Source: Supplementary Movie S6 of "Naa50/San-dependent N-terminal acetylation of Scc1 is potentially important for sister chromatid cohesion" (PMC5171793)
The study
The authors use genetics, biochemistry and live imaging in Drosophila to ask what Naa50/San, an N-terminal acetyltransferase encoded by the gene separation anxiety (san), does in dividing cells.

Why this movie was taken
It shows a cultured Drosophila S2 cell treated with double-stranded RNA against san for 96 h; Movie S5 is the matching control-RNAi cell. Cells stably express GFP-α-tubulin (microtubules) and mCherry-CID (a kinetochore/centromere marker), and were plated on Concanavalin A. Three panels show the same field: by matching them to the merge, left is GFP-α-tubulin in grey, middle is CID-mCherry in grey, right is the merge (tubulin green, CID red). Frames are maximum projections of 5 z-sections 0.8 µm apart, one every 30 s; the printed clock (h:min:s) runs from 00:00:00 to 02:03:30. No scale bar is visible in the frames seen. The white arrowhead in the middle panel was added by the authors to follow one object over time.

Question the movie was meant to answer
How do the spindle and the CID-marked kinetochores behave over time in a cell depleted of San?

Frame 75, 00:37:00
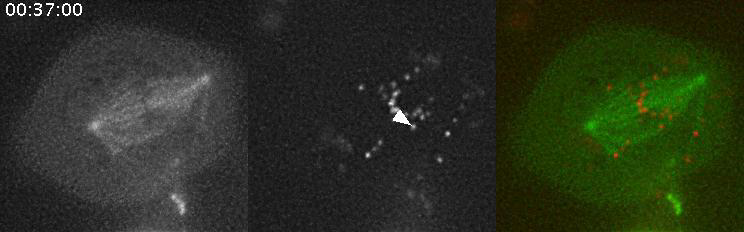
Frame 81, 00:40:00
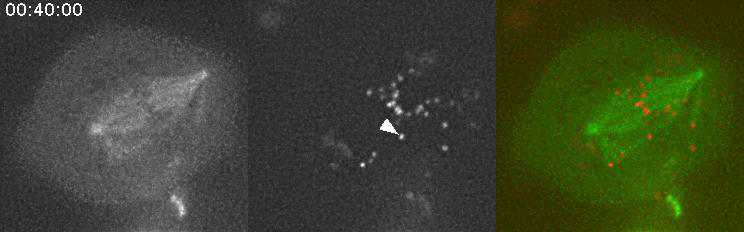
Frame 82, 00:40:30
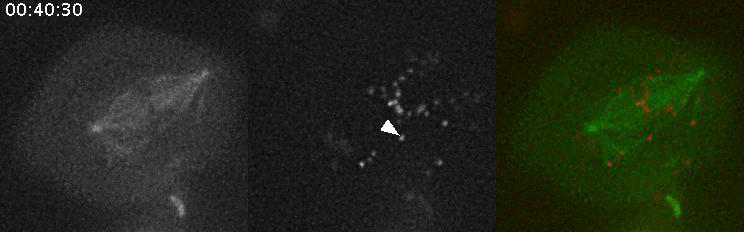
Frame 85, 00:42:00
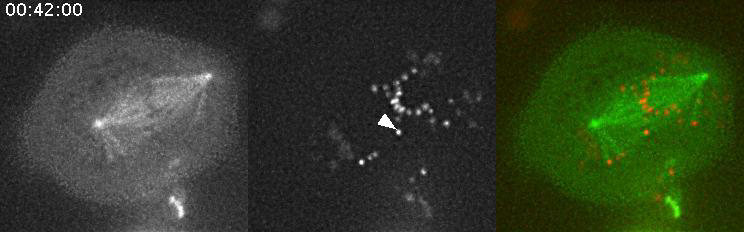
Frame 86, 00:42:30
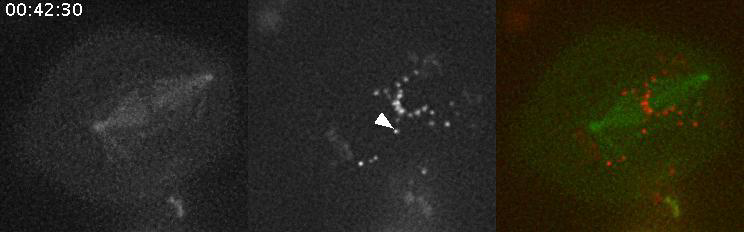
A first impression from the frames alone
A row of three kinetochores swings about the pole like a hinge at nearly constant distance, slowly outward and then quickly inward. Seen: the row swings away from the spindle axis between about 28:00 and 46:30. The bundle goes from slanting along the spindle flank to roughly perpendicular to the axis. By 49:00 the row has folded most of the way back. By eye, the outermost kinetochore stays about equally far from the pole during both the slow outward and the fast inward swing, so my earlier statement that the bundle shortened as it folded in may be wrong for the kinetochore end. Inference: a fibre attached to one pole may hold a set length, with polar ejection balancing the pull, while its angle is free because no sister fibre anchors the far end. The fast return could be crosslinker zippering or capture from the opposite pole. This would separate control of fibre length from control of fibre angle.

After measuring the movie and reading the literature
Chromosome ends swing around pole at steady distance
In one dividing fly cell whose chromosome copies have come apart, a row of three kinetochores (the chromosomes' attachment points) swings about 50 degrees away from the spindle over some 14 minutes and folds most of the way back in about 2 minutes, and the one that could be followed throughout stays at nearly the same distance from its pole.

A cell that loses cohesion enters mitosis with separated chromatids, each with a single kinetochore. Normally a sister pulled by the opposite pole helps keep each kinetochore fibre along the spindle. What does a fibre do without it? This movie offers one event, in one cell, in projection; depth, repeats and mechanism could not be tested.

The first reader's observation holds. Three CID spots lie in a row at the end of a tubulin bundle from the left pole. The outermost, found in every frame, stayed 39.6±1.6 px from the pole for 28 min, while its angle to the spindle axis rose from about 50° to 106° and returned. The outward swing ran at 3.6°/min from about 32:30, later than the reader thought, and the return at 21°/min. Constancy is approximate: distance crept up by about 9%, correlated with angle (r=0.46), and was shorter before frame 57. The other two members were looser. They had arrived separately, the inner one from near the pole some minutes before, so the row is a gathering, not a fixed unit.

The method can detect change: the inner kinetochore moved from 9 to 43 px, and a right-pole side kinetochore went from about 60 to 40 px and partly back, within 20° of angle. Pole movement explains only part of the swing: with the pole frozen it is 44° out and 30° back.

Several measurements weaken the hinge. Circle fits do not place the pivot on the pole, and in raw coordinates the return is nearly straight. The automatic bundle angle correlates poorly with the kinetochore (0.19), and no separate bundle is detected on frames 99-106. A bundle clearly follows outward; the return could instead be release and recapture. The row member nearest the spindle seems to lead it, suggesting a pull from the spindle side, but zippering, capture and polar ejection remain untested.

Among four other san-RNAi movies opened, none gave a measured repeat, though side bundles are visible in S3 and S4; the control is one short, dim cell.

The text read and Figure 2 report oscillation towards and away from poles, not this swing; Supplementary Figure 2 was not viewed. Pivoting about poles is known from microneedle work and yeast, and local length control from unfocused spindles. What remains is a spontaneous example of known behaviour, worth 3D tracking in more cells.

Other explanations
1. Independent drift of kinetochores at similar radius. For: the members arrived separately, and K2/K3 radii vary more. Against: shared angular motion with a following bundle for about 15 min. 0.12.
2. Pole or spindle motion alone. For: poles move about 7 px, about a quarter of the return. Against: frozen-pole swing is 44° out, 30° back; debris steady. 0.05 as sole cause.
3. Tilt in depth concealing a length change. For: projection of five planes 0.8 µm apart. Against: it would have to cancel in both phases. Untested; 0.15.
4. Return phase only: release from the fibre and capture by other microtubules. For: no bundle detected on frames 99-106, near-straight path. Against: distance held at 40.0±0.5 px; a bundle ending at K1 is seen later. 0.3.
5. Outward phase only: flow or cell-shape change pushes the bundle. For: slow. Against: the right-pole bundle does not swing out at the same time. 0.15.
Rivals 4 and 5 concern one phase, so the figures do not sum to one.

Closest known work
Nearest: PMC7117910 (opened, passages). K-fibres in PtK2 cells pulled by a microneedle pivot around poles but not near chromosomes; it cites the same in insect cells (Begg and Ellis 1979). Same: the pole acts as a hinge. Left as new: a spontaneous swing, over minutes, of a bundle in a cohesion-defective cell, with pole-to-kinetochore distance tracked.
PMC4127178 and PMC4863148 (opened, passages): microtubules pivot around the yeast spindle pole while searching for kinetochores. Same: pivoting. Different: yeast, random angular diffusion.
PMC10348741 (opened, passages): k-fibre length is kept locally, with poles coordinating. Same: length control separable from arrangement. Different: dynein-inhibited mammalian cells.
PMC3149067 (opened, passages): single chromatids scatter after cohesion loss in human cells; no fibre-angle tracking in the passages read.
PMC3719216 (not opened): Drosophila error-correction assay, an unchecked lead.

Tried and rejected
First linking merged tracks (the K1 values for frames 44-60 remain usable); replaced by exclusive assignment. Circle fits: 57-102 gave radius 50.7±6.9 with centre off the pole; the return alone gave centre (-16±12, -23±18) px; raw-coordinate fits over 68-102 and 96-102 diverged to straight lines. Bundle-peak angle too noisy, correlation 0.19. S2 kymograph did not resolve a side bundle, so it is no negative. Right-pole track after about frame 112 is weak and unused. Scale-bar conversion rejected.

